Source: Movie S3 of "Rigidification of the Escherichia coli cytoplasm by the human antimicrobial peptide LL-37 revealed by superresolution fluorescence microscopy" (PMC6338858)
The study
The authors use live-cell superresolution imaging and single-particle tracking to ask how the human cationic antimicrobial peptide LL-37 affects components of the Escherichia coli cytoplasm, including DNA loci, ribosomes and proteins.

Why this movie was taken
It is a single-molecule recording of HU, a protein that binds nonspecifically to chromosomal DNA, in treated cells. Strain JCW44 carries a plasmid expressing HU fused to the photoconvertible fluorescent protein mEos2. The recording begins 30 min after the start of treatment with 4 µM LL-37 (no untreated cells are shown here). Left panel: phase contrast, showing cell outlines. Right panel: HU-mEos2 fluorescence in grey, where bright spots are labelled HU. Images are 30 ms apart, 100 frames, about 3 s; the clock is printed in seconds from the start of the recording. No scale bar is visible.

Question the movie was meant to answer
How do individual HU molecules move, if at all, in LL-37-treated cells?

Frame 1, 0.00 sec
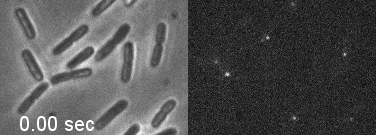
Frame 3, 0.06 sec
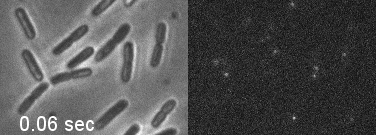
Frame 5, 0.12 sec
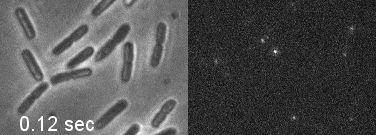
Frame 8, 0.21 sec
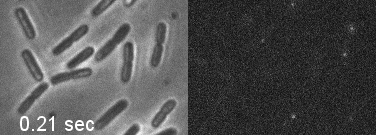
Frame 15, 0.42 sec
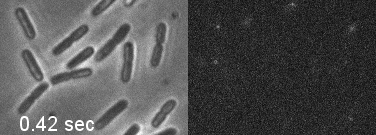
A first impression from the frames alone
HU emission returns to a few sites per cell instead of sampling the nucleoid. Seen: in each of these cells, emission separated by long dark gaps reappears at or within about a fifth of a cell width of earlier sites, and few new places light up. Established: HU is abundant, so sparse random photoconversion should light different places, while mEos2 blinks and can return after dark periods. Inference: either most recurrences are one immobile molecule blinking, or HU is concentrated in small immobile clusters, perhaps condensed DNA or LL-37-bound complexes, so different copies light at the same place. The second would be a structural change in the nucleoid, not just slower HU.

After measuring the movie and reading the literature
Labelled HU flickers on and off in place
In peptide-treated bacteria the light from a tagged DNA-binding protein often returns to the same spots after going dark, but tagged ribosomes in the one comparison movie do the same and many new spots keep appearing, so blinking of nearly motionless single tags is the simplest, though untested, explanation.

The question is whether HU, which coats the chromosome, has gathered into a few fixed spots in LL-37-treated E. coli, or whether single tagged molecules merely flicker in place. The direct tests (isolated mEos2 at this laser power, varied activation, untreated cells) cannot be run on these movies, so the cause is inferred.

The returns are real. In one movie of 12 cells, 19 of 43 onsets after at least ten dark frames lay within a fifth of a cell width of an earlier spot; random placement gives three to five, and non-blinking random molecules never reproduced the total number of returns. Two parts of the observation do not hold. The other 24 of 43 onsets were at new places, and new sites kept appearing. And two named sites were on almost continuously for 1.5-2 s; subsampled stills exaggerated their gaps.

The most useful comparison is the one ribosome movie, with the same fluorophore and treatment. Ribosomes return at least as often (24 of 56 sites against 19 of 57), and the gap distributions are not distinguishable at this sample size. So recurrence is not peculiar to HU. What the two movies share is mEos2 and a treatment that slows motion. Simulated random blinking molecules give the observed number of returns with a tuned return probability, and published work shows mEos2 blinking producing apparent clusters. Once repeats are merged, HU sites are not clustered beyond chance, though this test is blind below about 200 nm.

Three measurements cut against the simplest version. The fitted HU dark time, 0.57 s (0.39-0.99), is longer than the published 0.1-0.4 s and than the ribosomes' 0.35 s (0.26-0.48). Five of 14 long-run returns are displaced, more than static blinkers predict (P about 0.01-0.03). And at two sites brightness and position change together. Ribosomes show a similar displaced share (6 of 15), so slow motion or overlapping emitters is as good an account as HU clusters, but small clusters at a few sites remain possible.

The source paper reports slower HU from six-step tracks and a broad, somewhat expanded HU distribution after LL-37, against gross condensation. It does not analyse returns after dark gaps. Two HU spots here show nearly flat displacement for 1.5-2 s, in line with a rigid chromosome, but without an untreated movie I cannot say LL-37 caused it.

Conclusion: blinking of nearly immobile labels is the best account (about 75%). The finding is ordinary unless a blink-free HU map shows otherwise.

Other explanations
(a) Immobile HU nanoclusters (condensed DNA or LL-37 complexes), different copies lighting: about 10%. For: displaced long-run pairs (5 of 14, more than static blinkers predict) and the longer HU dark time. Against: ribosomes recur as much; no excess of site pairs (26 under 6 px against 23.8 expected; ribosomes 54 against 44.6, just above their 95% limit of 53); new sites keep appearing. The pair test is blind below about 2 px because nearer sites were merged. 
(b) Different molecules meeting by chance: about 4-7 onsets, not 19; excluded as sole cause by simulation. 
(c) Slow motion of one tethered molecule: a likely contributor to the displaced pairs; not separable from (a) here. 
(d) Threshold flicker of dim steady emitters: true for short gaps at (81,57), (104,4), (23,10); long gaps mostly near background. 
(e) Molecule moving in and out of focus: about 5%, not excluded at broad spots. 
(f) Fixed non-cell light: defocused blobs at (60,20) and (14,61) exist but lie outside the cell outlines used.

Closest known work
Nearest: PMC3520911 (opened passages): FtsZ-mEos2 in fixed E. coli; mEos2 blinking makes apparent clusters from one molecule, mean off-time 0.10 s (others 0.1-0.4 s). Same fluorophore and artefact; different protein, fixed cells, no peptide. Left as new: only that the same pattern shows in LL-37-treated HU and ribosome movies, with a somewhat longer HU dark time. 
PMC6338858 (opened): source; slowed HU, no site-return analysis. 
PMC7536177 (opened passages): mEos3.2, about 3 gaps per molecule; random blinking molecules look clustered. In vitro platform, related fluorophore. 
PMC6260607 (opened passages): reversible mEos2 switching changes apparent clustering; mammalian cells. 
PMC13126253 (opened passages): very slow or confined HU-PAmCherry in stationary phase and in hns deletion; no LL-37. 
PMC7298701 (opened passages): HU-PAmCherry in stationary phase; different condition.

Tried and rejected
Automatic phase segmentation failed, so cells were outlined by hand as capsules; this could shift null values somewhat. Kaede was opened as a mobile control, but 0.2 s is too short for long-gap returns. Rejected as sole causes: stage drift, repeated frames, saturation, noise detections and chance overlap. Strictly static blinking as the whole explanation was also rejected for HU: too many displaced returns. My earlier dark-time estimate of 0.4 s ignored truncation by the movie's end; the corrected fit is 0.57 s.

